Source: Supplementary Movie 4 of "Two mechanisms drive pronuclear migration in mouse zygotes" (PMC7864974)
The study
The authors film living mouse eggs fertilised in vitro, from the formation of the male and female pronuclei (the nuclei holding the paternal and maternal chromosomes) onwards, and test what moves the pronuclei from the periphery of the zygote towards its centre.

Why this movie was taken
Oil droplets, roughly the size of pronuclei (9 to 24 µm across in the study), were used as passive objects to probe for forces in the cytoplasm. Here a droplet lies in the vicinity of the male pronucleus. The zygote expresses H2B-mCherry (magenta), which labels DNA and so marks the pronucleus; the grey image appears to be transmitted light, though the legend does not say so. It is a single cropped view of part of one zygote, with no drug treatment mentioned. The printed clock runs from -3 to 57 min, with 0 min at pronuclear formation; 21 frames, so about 3 min apart. Scale bar 10 µm.

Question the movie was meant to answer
Does an oil droplet near the male pronucleus change position over this hour, and if so when, in which direction, and how does this compare with the pronucleus?

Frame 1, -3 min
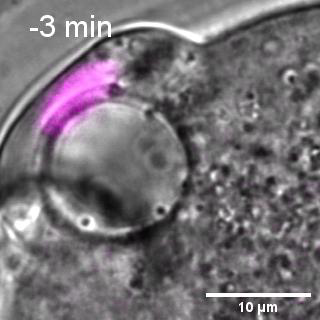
This mouse zygote is about to form its male pronucleus, and the sperm's chromatin still lies just under the plasma membrane. H2B-mCherry marks that chromatin as a curved band about 9 µm long, between the cell surface and an oil droplet about 14 µm wide. No rounded pronucleus is evident yet, as expected 3 min before formation. The droplet probably squeezes the chromatin into this crescent, although refraction by the oil may distort its inner edge.

The surface bulges over the chromatin and meets the neighbouring membrane at a sharp notch, which fits a fertilisation cone: an actin-rich protrusion that, in other work, forms over the sperm chromatin. Sperm chromatin normally decondenses with maternal histones, gains an envelope and swells into a pronucleus, which then travels inward. Cone flattening, actin motors, and microtubules with dynein have all been implicated in that journey.

The droplet lacks a nuclear envelope and presumably the specific attachments that motors use on one. If it moves inward with the pronucleus, a force on the cytoplasm or direct pushing would be favoured; if it stays, pronucleus-specific pulling would be. At present it sits partly within the bulge, touching or nearly touching the chromatin, with granular cytoplasm on its inner side. One frame cannot show movement, so this is the starting position.

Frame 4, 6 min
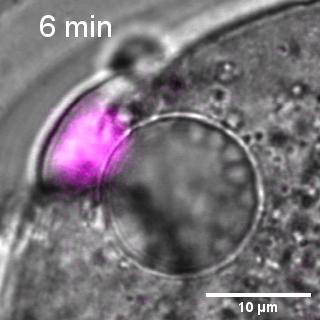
The oil droplet is already moving inward as the male pronucleus forms. Over 9 min its centre shifts about 6 to 7 µm toward the cell interior at a near-steady 2 µm or so per 3 min, leaving the bulge for the granular cytoplasm. Inert oil has no nuclear envelope for motors to grip, so a force not specific to the pronucleus must be moving it.

The cone is shrinking at the same time. The membrane over the chromatin retreats inward, and one shoulder of the cone ends as a small rounded bleb, so retraction probably drives cytoplasm and contents inward. The space between membrane and droplet roughly doubles, however, so the membrane is not simply pressing a rigid stack.

The H2B-mCherry chromatin also shifts inward, by less than the droplet, and changes from a thin crescent to a plump mass still touching it. This fits both a swelling pronucleus and relief from squeezing. The expanding pronucleus may itself push the droplet, so contact pushing and bulk cytoplasmic force remain unseparated.

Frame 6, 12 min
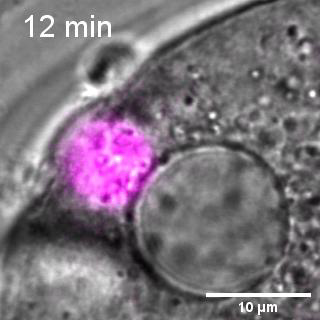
The flattening fertilisation cone is now carrying both bodies inward. The droplet moves about 3.7 µm in 6 min, slowing from roughly 2.3 µm to 1.4 µm per 3 min, while the male pronucleus moves about 2.2 µm at an even pace of 1.1 µm per 3 min. Their centres separate by about 1 µm by 9 min and only a few tenths more by 12 min, as the slowing droplet comes closer to the pace of the pronucleus. Pronuclear swelling could account for part of the early separation, but swelling alone would not carry both inward. Cytoplasmic flow driven by cone retraction probably contributes, although a pronucleus moved by other forces could still push the droplet ahead of it.

The membrane over the chromatin sinks while the neighbouring surface moves outward and the flanking notch smooths out, so the cone is merging with the cell's contour, perhaps under cortical tension. The bleb persists.

H2B-mCherry chromatin rounds into a body about 8.5 µm across, consistent with decondensation inside a young pronucleus. Its mottling follows granules in the transmitted-light image, so it probably reflects cytoplasm above or below rather than structure in the chromatin, and nucleolar precursors cannot be recognised yet.

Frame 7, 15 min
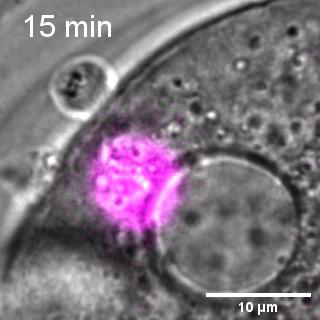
The male pronucleus is now outrunning the oil droplet. It moves inward about 3 µm in 3 min, its fastest step so far, while the droplet moves about 1.5 to 2 µm. Their centres therefore close by roughly 1.5 µm, ending the near-constant spacing, and the H2B-mCherry signal now overlaps the droplet's rim. The pronucleus is probably sliding above or below the droplet, although refraction by the oil could exaggerate the overlap. If so, head-on pushing is a weaker explanation for the droplet's motion, and the pronucleus may feel an additional pull, perhaps through its envelope.

The fertilisation cone is almost flat. The membrane sinks less than the pronucleus advances, and 2 to 3 µm of cytoplasm now separates them, so the membrane is not pressing directly on the pronucleus. Retraction could still drive flow, but the two bodies need not follow it equally.

The bleb is now a sharply outlined sphere touching the surface, and may already have pinched off.

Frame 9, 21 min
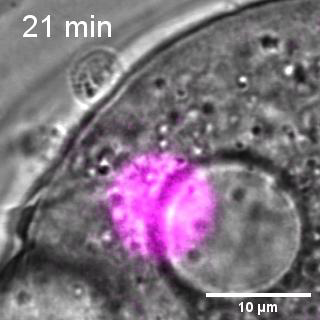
The system now looks two-phased: with the fertilisation cone nearly flat, the oil droplet has almost stopped, advancing only about 0.4 µm per 3 min. The male pronucleus moves another 3 µm or so by 18 min, then also slows, to about 0.5 µm by 21 min. The droplet's stall fits a cone-linked force that fades as the cone disappears. The pronucleus's extra advance suggests an additional force on it, or that it simply slipped free past the droplet. Dynein need not be the cause: in a companion zygote of this study treated with nocodazole, which depolymerises microtubules, the male pronucleus still jumped about 11 µm within 15 min. Actin assembling behind the pronucleus is another candidate, which this movie does not label. The later slowdown could mean drag against the droplet, or movement in depth that this view misses.

Their centres close from about 9.5 to 7 µm, less than their combined radii, and the H2B-mCherry outline stays round across the droplet's rim. This strengthens the view that they overlap in depth.

The membrane barely sinks, yet the gap behind the pronucleus roughly doubles to 5 to 6 µm, with granules now visible there, perhaps as cytoplasm refills it. The pronucleus swells to about 10 µm, consistent with continuing decondensation and nuclear import.

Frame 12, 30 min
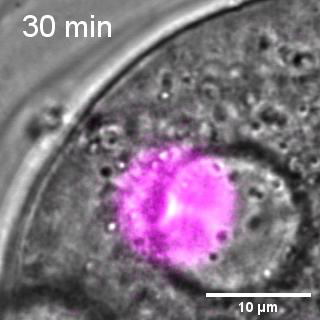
The two bodies have now uncoupled: the male pronucleus continues inward while the oil droplet stays stalled. Between 21 and 24 min the cell surface, pronucleus and droplet all shift outward together by about 0.5 to 1 µm, a movement of the whole zygote in the field rather than a retreat of either body. The pronucleus then advances about 0.7 µm per 3 min. Its trailing edge also moves inward, so swelling to about 11.5 µm cannot explain the whole advance. The droplet makes no inward progress. Their centres close to about 5.5 µm, with H2B-mCherry overlapping roughly half the droplet, so the pronucleus is very probably passing above or below it rather than pushing it.

The fertilisation cone is gone. The remaining fold disappears by 24 min and the surface no longer sinks, so membrane retraction can no longer be pushing contents inward. Continued movement of only the pronucleus fits a slower, pronucleus-specific force. Microtubules with dynein, or actin assembled behind the pronucleus, could supply it, and this view shows neither. The bleb blurs to a bright spot at 24 min and is out of view by 27 min, so it has left the focal plane and may or may not have detached.

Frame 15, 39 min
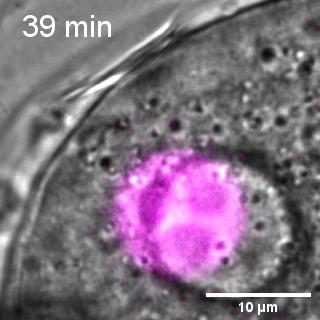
The male pronucleus keeps growing while its inward travel slows to a creep. The H2B-mCherry outline widens from about 11.5 to 12.5 µm, probably through nuclear import and further chromatin decondensation. Its leading edge advances about 1.1 µm over the droplet, but swelling accounts for only about 0.4 µm of that: its trailing edge also moves in by about 0.4 µm and its centre by about 0.8 µm in 9 min. A weak force on the pronucleus, opposed by drag, therefore still seems to act, though this interval cannot say whether microtubules or actin supply it.

The oil droplet remains stalled, with perhaps a few tenths of a micrometre of outward drift, too little to interpret. With the fertilisation cone gone, nothing visible is driving it inward. Centre spacing falls to about 4.5 µm, supporting overlap in depth.

Two rounded domains, 3 to 4 µm across, become clearer inside the pronucleus and may be nucleolar precursor bodies. They are seen in transmitted light where the pronucleus overlaps the droplet. The smaller dark spots resemble granules seen outside the pronucleus.

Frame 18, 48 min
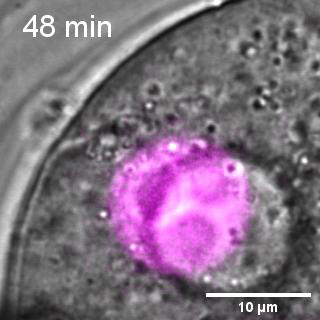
Inward transport has now essentially stopped for both bodies, and the male pronucleus mainly keeps growing. Its H2B-mCherry outline widens from about 12.5 to 13.4 µm. Its leading edge makes no clear gain over the droplet while its outer edge expands toward the surface, as swelling in place predicts. Pronucleus and droplet shift outward together by less than 1 µm, mostly between 39 and 42 min, and their centres stay about 4.5 µm apart. The cell surface and debris outside it shift the same way at the same time, so this is the whole zygote moving in the field rather than transport within it. Any pronucleus-specific force is now too weak to see, or is balanced by drag.

The stall does not mean that the cytoplasm has solidified: granules around the pronucleus rearrange between time points. In mouse oocytes, a gradient of actin-driven vesicle activity does centre oil droplets (PMC7054987), but here such agitation gives the droplet no net inward movement over these 9 min.

One presumed nucleolar precursor, nearly 4 µm wide, stands out in transmitted light, while the other is less distinct. The bright zone beside them is bright in transmitted light too, so it does not show denser chromatin. By 48 min a thin bright line runs 2 to 3 µm inward from the surface near the former cone, possibly a membrane fold or part of the sperm tail.

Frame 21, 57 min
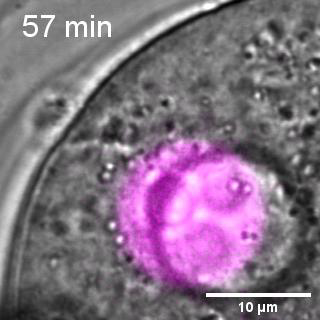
The male pronucleus makes one more small move inward without the oil droplet. Its centre shifts about 0.7 µm inward between 48 and 51 min, while the droplet and the cell surface hardly move, and spacing falls from about 4.6 to 3.9 µm. Both edges of the pronucleus advance, so swelling alone does not explain the step. A weak pronucleus-specific force may therefore still act intermittently, though a brief slip past the droplet would look the same. Over the next 6 min pronucleus and droplet creep inward together by about 0.5 µm, too little to interpret, and spacing stays near 4 µm.

H2B-mCherry widens from about 13.4 to 14 µm, consistent with continuing nuclear import. The second presumed nucleolar precursor sharpens again in transmitted light, so both are now visible. The thin line running inward from the surface near the former cone now extends about 6 µm, and remains unidentified.

Over the hour, the droplet made nearly all its inward journey by 21 min, while the fertilisation cone flattened. An inert body can therefore be carried inward, favouring a non-specific force, probably cone-linked flow with possible early pushing by the pronucleus. The pronucleus's later, additional advance suggests a second, more specific force, but this movie alone cannot identify actin, or microtubules with dynein, as its source.

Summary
At fertilisation, the mouse egg's cortex bulges over the sperm chromatin as a fertilisation cone, and the chromatin becomes a male pronucleus that must leave the periphery. At -3 min, H2B-mCherry marked a chromatin crescent between the membrane and an oil droplet. As the cone flattened, droplet and chromatin moved inward, with the droplet leading and covering about 10 µm by 12 min. From 12 to 18 min the pronucleus made its fastest advance while the droplet slowed and had almost stopped by 21 min. The pronucleus then overlapped the droplet, probably above or below it, and crept further in until about 39 min. By then the cone had gone. It took one more small step, without the droplet, at 48 to 51 min; small outward shifts at 21 to 24 and 39 to 42 min were of the whole zygote. The pronucleus kept growing, from about 8.5 µm at 12 min to 14 µm at 57 min, and two presumed nucleolar precursors became visible. Cone-linked cytoplasmic flow probably carried both bodies first, with a more specific force possibly acting later on the pronucleus.

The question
Yes. The droplet moves about 12 µm toward the cell interior, nearly all between -3 and 21 min and fastest before 9 min, then stays within about 1.5 µm of its position. The pronucleus at first falls behind, travels about 13 µm by 21 min, and gains roughly 2.5 µm more by 57 min, or about 3 µm relative to the droplet. The frames at -3, 12 and 21 min show the shared inward phase; those from 21 to 57 min show the stall. The movie answers clearly whether, when and where the droplet moves. It answers the comparison only partly, because movement in depth is unseen, swelling shifts the pronuclear edges, and early pushing by the pronucleus remains possible. It does not identify the force.

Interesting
First, the retracting cone left a bleb about 5 to 6 µm wide with granular contents, on the surface from 6 min and out of view by 27 min. Retraction may raise local pressure and shed cytoplasm. It may have detached or only left the focal plane. Membrane dye, F-actin imaging in depth and myosin inhibition could test it.

Second, the pronucleus sped up between 12 and 18 min just as the droplet slowed. This could mark an added force on the pronucleus, or simply slipping free past the droplet; I am moderately unsure. Microtubules may not be needed for such a step, since in one companion zygote treated with nocodazole the male pronucleus still moved about 11 µm in the first 15 min. In another companion zygote cortical F-actin was enriched behind the male pronucleus, so actin is a candidate. Imaging in depth, comparing zygotes without droplets, and disrupting actin or microtubules could separate these.

Third, the pronucleus grew 1.6-fold in diameter between 12 and 57 min, about 4.5-fold in volume if spherical, and continued while transport had nearly stopped. Growth therefore seems not to need migration. I am fairly confident of the growth, less so of its amount, given blur and refraction by oil. Volume imaging while blocking nuclear import or migration would test this.

